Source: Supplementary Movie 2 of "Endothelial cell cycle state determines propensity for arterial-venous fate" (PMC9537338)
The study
The authors ask how cell cycle state relates to arterial and venous identity in endothelial cells, using mice and cultured human endothelial cells that carry a fluorescent cell cycle reporter (FUCCI).

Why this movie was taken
It is a check of the cultured-cell model. Human umbilical vein endothelial cells (HUVEC) carry the lentiviral Fast-FUCCI reporter; no treatment is mentioned. Green is mAG fused to a Geminin fragment, designed to mark S/G2/M; red is mKO2 fused to a Cdt1 fragment, designed to mark G1 (the text also calls these mVenus and mCherry). Cells with neither colour are called FUCCI-negative. Single panel: the two fluorescence channels overlaid on a grey brightfield image, taken on an inverted microscope at 37 °C and 5% CO2. Filmed over 48 h in 97 frames, so about 30 min per frame if evenly spaced (interval not stated). No clock or scale bar is printed in the first and last frames.

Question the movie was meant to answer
How does each reporter colour behave over time in individual cells, and how does this relate to cell division?

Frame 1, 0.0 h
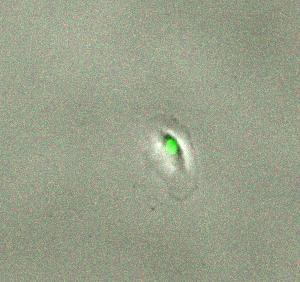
A single human umbilical vein endothelial cell begins the movie probably in S or G2, committed to a division cycle. Its mAG-Geminin reporter is bright and no mKO2-Cdt1 signal is detectable. The reporter is confined to one compact oval, presumably the nucleus, and the cell is elongated, with a thick centre and faint, thin margins spread on the substrate. A mitotic cell would normally round up and, once its nuclear envelope broke down, let the reporter spread through the cytoplasm, so interphase is more likely. One frame cannot separate S from G2.

The reporter reads out two ubiquitin ligases, as known from other work. APC/C-Cdh1 destroys the Geminin fragment from late mitosis through G1, so it accumulates only after S phase begins. SCF-Skp2 destroys the Cdt1 fragment in S and G2, so it builds up during G1. Just after division both can be scarce, because Geminin has been cleared and Cdt1 has not yet accumulated, which would make a newborn cell FUCCI-negative.

The movie tests whether that order holds in single endothelial cells. No neighbour is visible, so contact inhibition is unlikely to be restraining this cell, and any daughters should be easy to trace to it.

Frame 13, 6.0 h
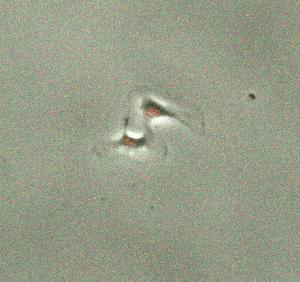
The cell has divided, and both daughters are now in G1, building up the mKO2-Cdt1 reporter. The mother kept bright nuclear mAG-Geminin through 1.5 h, rounded up at 2 h and had become two respreading daughters by 2.5 h, so at the start it was most likely in G2 rather than S.

mAG was already undetectable in both daughters at 2.5 h, as expected once APC/C has destroyed the Geminin fragment at mitotic exit. The rounded cell also shows no mAG, but its brightfield glare, and dilution of the reporter after nuclear envelope breakdown, could hide it, so the moment of loss is uncertain.

The newborn daughters passed through a short FUCCI-negative stage, with faint mKO2 from about 4 h and a clearer signal by 6 h. This gradual rise probably reflects Cdt1 fragment synthesis without SCF-Skp2 destruction, plus mKO2 maturation time. FUCCI-negative here therefore means very early G1. Meanwhile the daughters elongated and shifted position around each other, having regained adhesion and motility.

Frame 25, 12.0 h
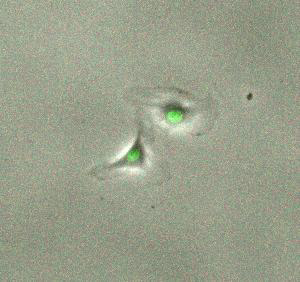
Both daughters have left G1 and are now in S phase or beyond, only about 5 to 7 h after their birth. mKO2-Cdt1 was still the only clear signal in both at 7 h. By 8 h one daughter carried mAG-Geminin and mKO2 together, while its sister was still mainly mKO2; the sister followed about an hour later, and by 10 h both showed only mAG. The G1/S switch therefore passes through a brief double-positive stage, not a FUCCI-negative gap.

Without division to dilute it, the rapid mKO2 loss points to active destruction, presumably by SCF-Skp2. mAG climbs more gradually through 12 h, as expected if APC/C-Cdh1 has switched off and new fragment accumulates. The dimmer mAG in the later daughter fits its delay.

The near-synchrony and short G1 probably reflect inherited proliferative drive with little crowding. Both cells keep extending and reshaping protrusions, so S-phase entry does not halt motility.

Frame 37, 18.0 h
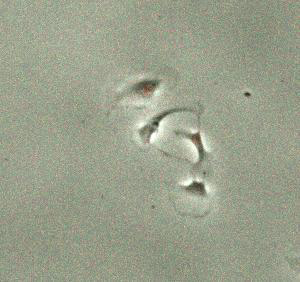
Both cells have completed a second division, leaving four granddaughters in early G1. The cell that switched on mAG-Geminin first was rounded at 15 h and two daughters by 15.5 h. Its sister was still spread with bright nuclear mAG at 16 h, rounded at 16.5 h and was two daughters by 17 h. The lag of roughly one hour at S-phase entry had thus become about 1.5 h at division, with S/G2/M lasting about 7 to 8 h in each, so most of the lag arose in G1 and a little was added later.

The sister's mAG vanished within an hour; halving at division cannot explain this, so mitotic-exit destruction by APC/C is likely. The newborn cells again look FUCCI-negative. One older daughter, which stayed apart from the others, regained weak mKO2-Cdt1 from about 17 h, some 1.5 h after birth. A second cell is mKO2-positive by 18 h, but it met its relatives just as the sister divided, so it could belong to either pair. Their mothers' full cycles, about 13 and 14.5 h, are a little shorter than the 15.7 h average reported for cultured HUVEC (PMC11564245), and the sequence repeats that of the first division.

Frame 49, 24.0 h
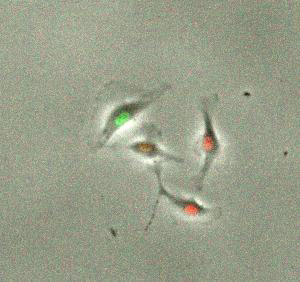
The four granddaughters are leaving G1 one at a time, so the near-synchrony of the previous generation has broken down. By 20 h all four had at least weak mKO2-Cdt1, but one had only a dim, mixed-looking signal, and by 21 h it showed mAG-Geminin alone, which has brightened since. That cell entered S phase only about 4 to 5 h after birth. A second is switching now: its mKO2 was bright at 23 h, and its nucleus now carries both reporters, with mKO2 already weaker. The other two remain in G1 at 7 to 8 h of age, with their mKO2 still strong.

The early cell lost mKO2 before it became bright, whereas its slower relatives kept accumulating it. Its intensity therefore probably reflects time spent in G1, and a dim cell need not be newborn. No cell divided, and the cells still have room to spread and migrate, so crowding is unlikely to explain the stagger. Unequal inheritance of regulators such as cyclin D or p21 is one possibility.

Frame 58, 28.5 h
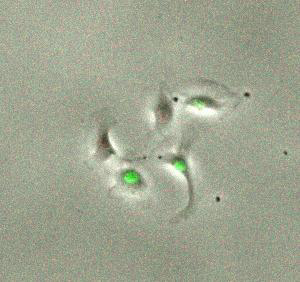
The earliest granddaughter has divided, while its three relatives have all crossed G1/S, so five cells are present. The dividing cell was spread with bright nuclear mAG-Geminin at 25 h, rounded at 25.5 h and had become two reporter-negative daughters by 26 h. The cell touching them kept its mAG, which rules out a general imaging loss and supports cell-autonomous APC/C destruction at mitotic exit. Faint mKO2-Cdt1 is now returning in both newborns, about 2.5 h after birth.

The cell switching at 24 h had lost mKO2 by 25 h. The other two became double-positive around 26 h and 28 h, and each was mainly mAG within about an hour, so strong mKO2 marked a long G1, not permanent arrest. G1 length thus ranged from about 4.5–5 h to 11–12.5 h, the upper value depending on which pair the last cell came from.

The dividing cell came from the pair born by 15.5 h, so its cycle took about 10.5 h, with S/G2/M near 5.5 h. Both are short beside averages reported for cultured HUVEC, 15.7 h for the cycle and 7.6 h for S plus G2 (PMC11564245), so this cell was quick in G1 and in S/G2/M. These durations rest on the assumed frame interval.

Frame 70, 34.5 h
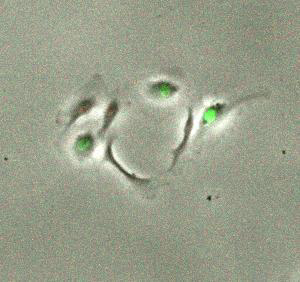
Two more cells have divided, giving seven, and the two newborns from the 26 h division have entered S phase. One of the cells with bright mAG-Geminin rounded at 31.5 h and was two reporter-negative daughters by 32.5 h; the second was still spread and bright then, rounded at 33 h and had divided by 33.5 h. Both dividing cells entered S phase before the cell still carrying bright mAG at 34.5 h. Their S/G2/M phases lasted roughly 7 to 8 h, making the earlier 5.5 h cell the exception.

The older new pair is regaining faint mKO2-Cdt1 about 2 h after birth, while the younger pair remains FUCCI-negative, stretched thin and moving apart.

The 26 h sisters built up mKO2 until 31.5 h, then switched almost together. At 32.5 h one was double-positive and the other only dimly labelled, with weak mAG; both were mAG-only by 33.5 h. A dim cell can therefore also be at G1/S, when mKO2 falls before mAG builds. Their matched G1, about 6 h, suggests shared inheritance, probably from their mother, despite the wider stagger among relatives.

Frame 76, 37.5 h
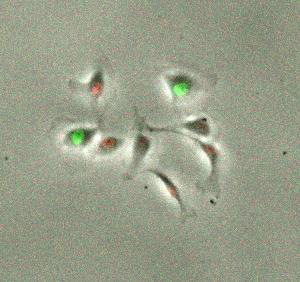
The last of the four granddaughters has divided, so the founder's third round of division is complete. All eight cells now belong to one generation, although their births span about 10 h, compared with about 1.5 h in the previous generation. The dividing cell was spread with bright mAG-Geminin at 34.5 h, rounded at 35 and 35.5 h, and had become two reporter-negative daughters by 36 h. Its S/G2/M lasted roughly 7 to 8 h after a long G1, so its full cycle of about 19 to 20.5 h was nearly twice the 10.5 h of the fastest granddaughter. The granddaughters divided in the order they entered S phase, suggesting that G1 timing largely set the stagger.

Six cells are now in G1. mKO2-Cdt1 has strengthened in the pair born by 32.5 h, has appeared in the 33.5 h pair, and is faintly returning in the newest daughters at about 1.5 h of age. The two cells born at 26 h remain in S/G2, and their mAG has brightened, consistent with continued accumulation while APC/C-Cdh1 is inactive.

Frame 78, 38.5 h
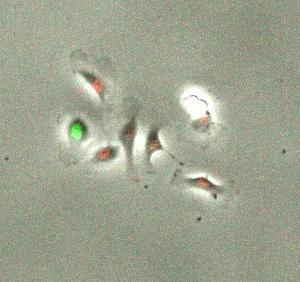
One of the two cells born at 26 h is entering mitosis, opening the founder lineage's next round of division. It was still spread with bright nuclear mAG-Geminin at 38 h, but by 38.5 h it has rounded into a highly refractile body. Its mAG is now undetectable, though brightfield glare may hide it. Two separate daughters cannot yet be resolved, and detachment or death remains possible, though prior rounding in this lineage led to division.

If this is mitosis, it comes about 6 to 6.5 h after S-phase entry. That is slower than its mother, which rounded about 5 h after hers, and only slightly quicker than its mother's relatives, so the mother's very fast S/G2/M does not appear to be fully inherited. Its sister switched on mAG within about an hour of it and remains in interphase.

The other six cells remain mKO2-positive in G1. They are still migrating, and one pair has moved apart leaving thin, beaded strands, probably retraction fibres.

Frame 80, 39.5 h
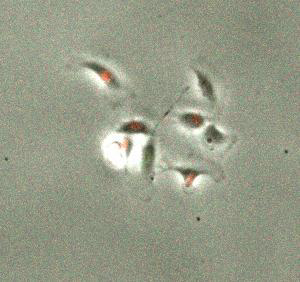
The rounded cell has completed mitosis, bringing the lineage to nine cells, and its sister has followed it into probable mitosis. By 39.0 h the first had become two reporter-negative daughters, which have since moved apart around a G1 neighbour, so detachment or death is ruled out. Its cycle took about 13 h, with S/G2/M near 6.5 to 7 h.

The sister still had bright nuclear mAG-Geminin at 38.5 h but was rounded by 39.0 h and remains so, with no mAG visible through its glare. Mitotic entry in this pair was therefore only about half an hour apart. The mKO2-Cdt1 beside it probably belongs to a G1 cell pressed against it.

A third cell is crossing G1/S: its dim, mixed-looking nucleus at 39.0 h now shows weak mAG without clear mKO2. It is probably one of the pair born by 33.5 h, which would make its G1 about 6 h. It has also retracted a long process, leaving a thin strand toward the newborn cells.

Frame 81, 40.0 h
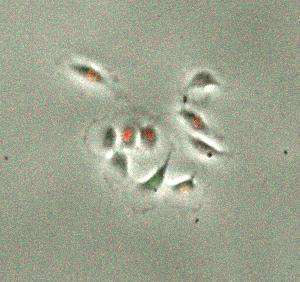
The second sister has now completed mitosis, bringing the lineage to ten cells. The body that was rounded at 39.0 and 39.5 h has become two flattened daughters lying side by side, with no clear mAG-Geminin or mKO2-Cdt1. With the glare gone, mAG loss is convincing and fits APC/C destruction at mitotic exit. The sisters entered mitosis about half an hour apart but finished about an hour apart, with cycles of roughly 13 and 14 h, so this pair stayed closely matched.

The mKO2-positive nucleus beside the mitotic cell is now clearly a separate G1 neighbour, as suspected. The four FUCCI-negative cells are thus the two newborn pairs, the older still unlabelled at about 1 h of age.

The cell crossing G1/S now has clearer nuclear mAG and no visible mKO2, supporting S-phase entry. Two other G1 nuclei look more orange, possibly early double-positivity, but one frame cannot establish that.

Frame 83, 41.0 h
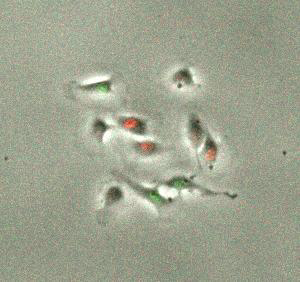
Two more cells have crossed G1/S, so three of the ten are now in S phase. The isolated cell at the colony's edge and the one beside the first S-phase cell had mixed-looking nuclei at 40.0 h. By 40.5 h both were dimmer and more mixed, and by 41.0 h both showed mAG-Geminin without visible mKO2-Cdt1. This confirms that they were in early double-positivity at 40.0 h. The fast mKO2 loss again fits SCF-Skp2 destruction, while the first cell's mAG has continued to build.

These two cells lie far apart, so contact between them cannot explain their matched timing. The isolated cell can be followed back to the pair born by 32.5 h, giving a G1 of about 8 h, yet its sister is still strongly mKO2-positive, so sisters can diverge. The other is probably sister to the first S-phase cell, both from the 33.5 h pair, with G1 of about 6 and 7 h. Three cells remain in G1, including two close neighbours whose mKO2 is still strong.

Very faint mKO2 may be returning in the daughters born by 39.0 h, now about 2 h old, as in earlier rounds. The pair born by 40.0 h remains essentially FUCCI-negative and has moved apart. No cell divided.

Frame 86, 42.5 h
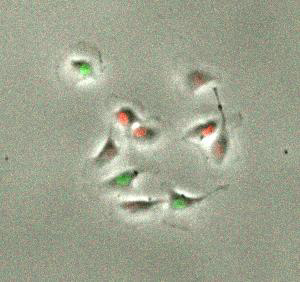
All ten cells now carry at least a trace of reporter, because the four newborns are leaving their FUCCI-negative window as mKO2-Cdt1 builds up in G1. The pair that already showed a hint of mKO2 at 41.0 h, the daughters born by 39.0 h, now has weak but clear nuclear signal. The other two, born by 40.0 h, are fainter, as their younger age predicts. A fourth generation of newborns thus regains mKO2 within about 2 to 2.5 h, supporting FUCCI-negative as very early G1 in these dividing cells rather than quiescence.

The three S-phase cells have kept and brightened their mAG-Geminin, so their commitment has held. The other three remain strongly mKO2-positive; having been born between about 32.5 and 36 h, they have spent at least 6.5 h in G1. One looked mixed at 41.0 h yet is now brightly mKO2-positive, so a mixed tint alone does not predict imminent S-phase entry.

No cell divided, and cells in both G1 and S phase kept migrating past one another.

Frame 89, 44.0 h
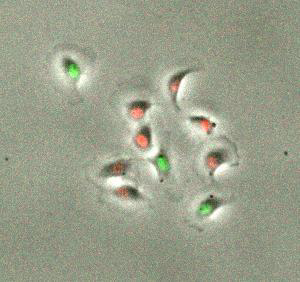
The colony has moved further through interphase without any cell dividing or crossing G1/S. The four youngest cells are advancing through G1: their nuclear mKO2-Cdt1 rises steadily, while mAG-Geminin stays undetectable. A dim signal here therefore marks early G1, unlike the dim cells seen at the G1/S switch. The two on the side away from the isolated cell are still brighter than the other two, fitting their ages of about 5 and 4 h.

The three mAG-positive cells remain spread in S/G2, about 3 to 4.5 h after switching. All three have brightened, most clearly the one inside the colony, consistent with continued accumulation while APC/C-Cdh1 is off. Of the three strongly mKO2-positive cells, two have spent about 8 h in G1; the third, one of the two close neighbours, was born by 32.5 h and has been in G1 for about 11.5 h, already near the longest G1 of the previous generation.

Motility continues in both phases. One young G1 cell pulled in its long beaded tail by 43.0 h, probably by actomyosin contraction as its rear adhesions released, and the dimmer G1 pair has moved together.

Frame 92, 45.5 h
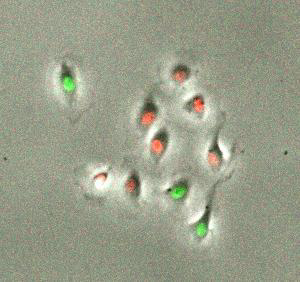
The colony is still in interphase, with three cells in S/G2 and seven in G1, but one young G1 cell has contracted sharply. This cell, from the dimmer G1 pair, separated from its partner and was already compact at 45.0 h. It is now partly rounded and refractile, yet still mKO2-Cdt1-positive. Cells rounding for division here came from a bright mAG-Geminin state, so this is probably not mitosis. Transient actomyosin contraction with loss of adhesion is more likely, although early detachment or death cannot be excluded. Rounding alone is therefore not proof of division.

The three mAG-positive cells remain spread about 4.5 to 6 h after switching, within the range of earlier S/G2/M phases. The three oldest G1 cells keep strong mKO2, two of them after about 9.5 h and the one born by 32.5 h after about 13 h, which slightly exceeds any G1 completed so far.

Migration continues in S/G2: the mAG-positive cell inside the colony moved away from its G1 neighbours, briefly trailing a thin tail that it had retracted by 45.0 h.

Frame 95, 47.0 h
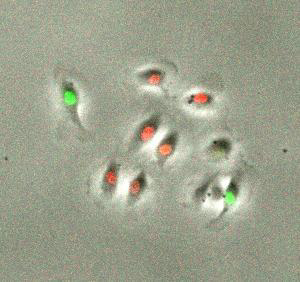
One S/G2 cell has divided, bringing the lineage to eleven, while another cell is crossing G1/S. The dividing cell, the inner of two mAG-Geminin neighbours, was spread and bright at 46.0 h, rounded by 46.5 h, and is now two adjoining reporter-negative daughters. Its neighbour kept bright mAG, again supporting cell-autonomous destruction by APC/C. The dividing cell was the first of the three to enter S phase, at about 39.5 h, so its S/G2/M took about 7.5 h, close to most earlier cycles.

The cell nearest this pair lost mKO2-Cdt1 progressively and now shows only weak, mixed signal with a hint of mAG. As before, Cdt1 destruction, probably by SCF-Skp2, seems to outpace Geminin build-up. It can be followed back to the pair born by 39.0 h, so its G1 lasted about 8 h, while older G1 cells in the colony have still not switched.

The contracted G1 cell respread by 46.0 h with mKO2 intact, making detachment or death unlikely. The isolated S/G2 cell also drew in transiently, leaving retraction fibres, then re-elongated without losing nuclear mAG. Migratory contraction is thus distinct from mitotic rounding, which here ends in reporter loss and two daughters.

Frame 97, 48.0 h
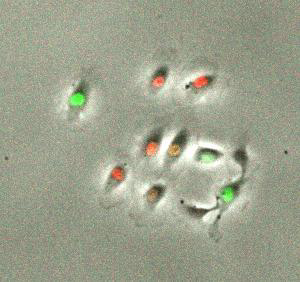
The colony ends the movie with a wave of G1 exit rather than division: one of the eleven cells has entered S phase and two more are probably crossing G1/S. The cell that was dim and mixed at 47.0 h now has clear nuclear mAG-Geminin without visible mKO2-Cdt1, confirming that its low signal marked the switch rather than new birth. Its nearest G1 neighbour went from orange to a dimmer mixed signal within an hour, and a cell in the lower pair faded similarly while its partner stayed strongly mKO2-positive. SCF-Skp2 is probably destroying Cdt1 in these cells before Geminin accumulates.

The newborn daughters remain FUCCI-negative at about 1 to 1.5 h of age and have migrated to opposite sides of their mAG-positive neighbour, joined to it by thin processes. The two older mAG cells stay in S/G2 after at least 7 h.

Across dividing cells, the order held: mAG, division, brief FUCCI-negative early G1, mKO2, then a double-positive or dim G1/S switch.

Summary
A single HUVEC founded a proliferating, migrating colony, with two degradation-controlled reporters reading out each cell's cycle phase. From other work, SCF-Skp2 destroys the Cdt1 fragment in S/G2, while APC/C-Cdh1 destroys the Geminin fragment from late mitosis through G1 (PMC10958192). The founder, bright with mAG-Geminin at 0 h, rounded by 2 h and was two daughters by 2.5 h. They regained mKO2-Cdt1 within hours, switched to mAG at about 8–10 h and divided by 15.5 and 17 h. Their four daughters left G1 at different times, dividing between 25.5 and 36 h to give eight cells. Two sisters in the fastest branch then divided by 39 and 40 h, and another cell by 47 h, so ten divisions produced eleven cells. mAG-positive phases lasted roughly 5–8 h, whereas G1 ranged from about 4.5 to 12 h in most cells and reached about 15 h in one near the end. Most of the stagger therefore probably arises in G1. Reported HUVEC averages are 8.1 h for G1, 7.6 h for S plus G2 and 15.7 h for the cycle (PMC11564245). Cells migrated and reshaped in every interphase state, and at 48 h some were still crossing G1/S.

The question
The movie answers the order of reporter states clearly. All ten dividing cells were bright with mAG-Geminin beforehand, rounded up, and produced FUCCI-negative daughters. Daughters regained mKO2-Cdt1, usually detectable about 1–3.5 h after birth, then passed through a double-positive or dim switch before becoming mAG-positive. The evidence is the first division (1.5–6 h), the G1/S switches (8–10, 24 and 40–41 h), and the divisions at 31.5–36, 38.5–40 and 46–47 h.

It answers the exact phase assignments only partly. There is no DNA synthesis marker, mitotic glare hides when mAG disappears, and everything descends from one founder. Long-lasting FUCCI-negative quiescence was not seen.

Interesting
First, sisters can match or diverge in G1. The 26 h sisters took about 13 and 14 h, and the 33.5 h pair probably left G1 about an hour apart. Of the 32.5 h sisters, however, one left G1 after about 8 h while the other stayed in G1 to about 15 h. Partial inheritance of p21 would fit: in other human cells, sisters' p21 levels correlate strongly and their G1 lengths moderately (PMC5364389). Confidence is low, with one lineage and no p21 readout. Test by tracking many lineages with p21 and CDK2 sensors.

Second, low signal has two meanings. Newborn cells are dark, but cells at G1/S can also dim as mKO2 falls before mAG builds (32.5, 47 and 48 h). Sorting FUCCI-negative cells might therefore mix both; with a related reporter, unlabelled retinal endothelial cells were likewise thought to include both stages (PMC11564245). Confidence is high for dimming, low for its effect on sorting. Test with EdU or PCNA and calibrated gates.

Third, contraction is separable from division. A G1 cell rounded partly at 45.5 h and respread with mKO2 intact, and an S/G2 cell contracted without losing mAG. This probably reflects adhesion turnover during migration. Confidence is moderate. Test with myosin and paxillin reporters and ROCK inhibition.

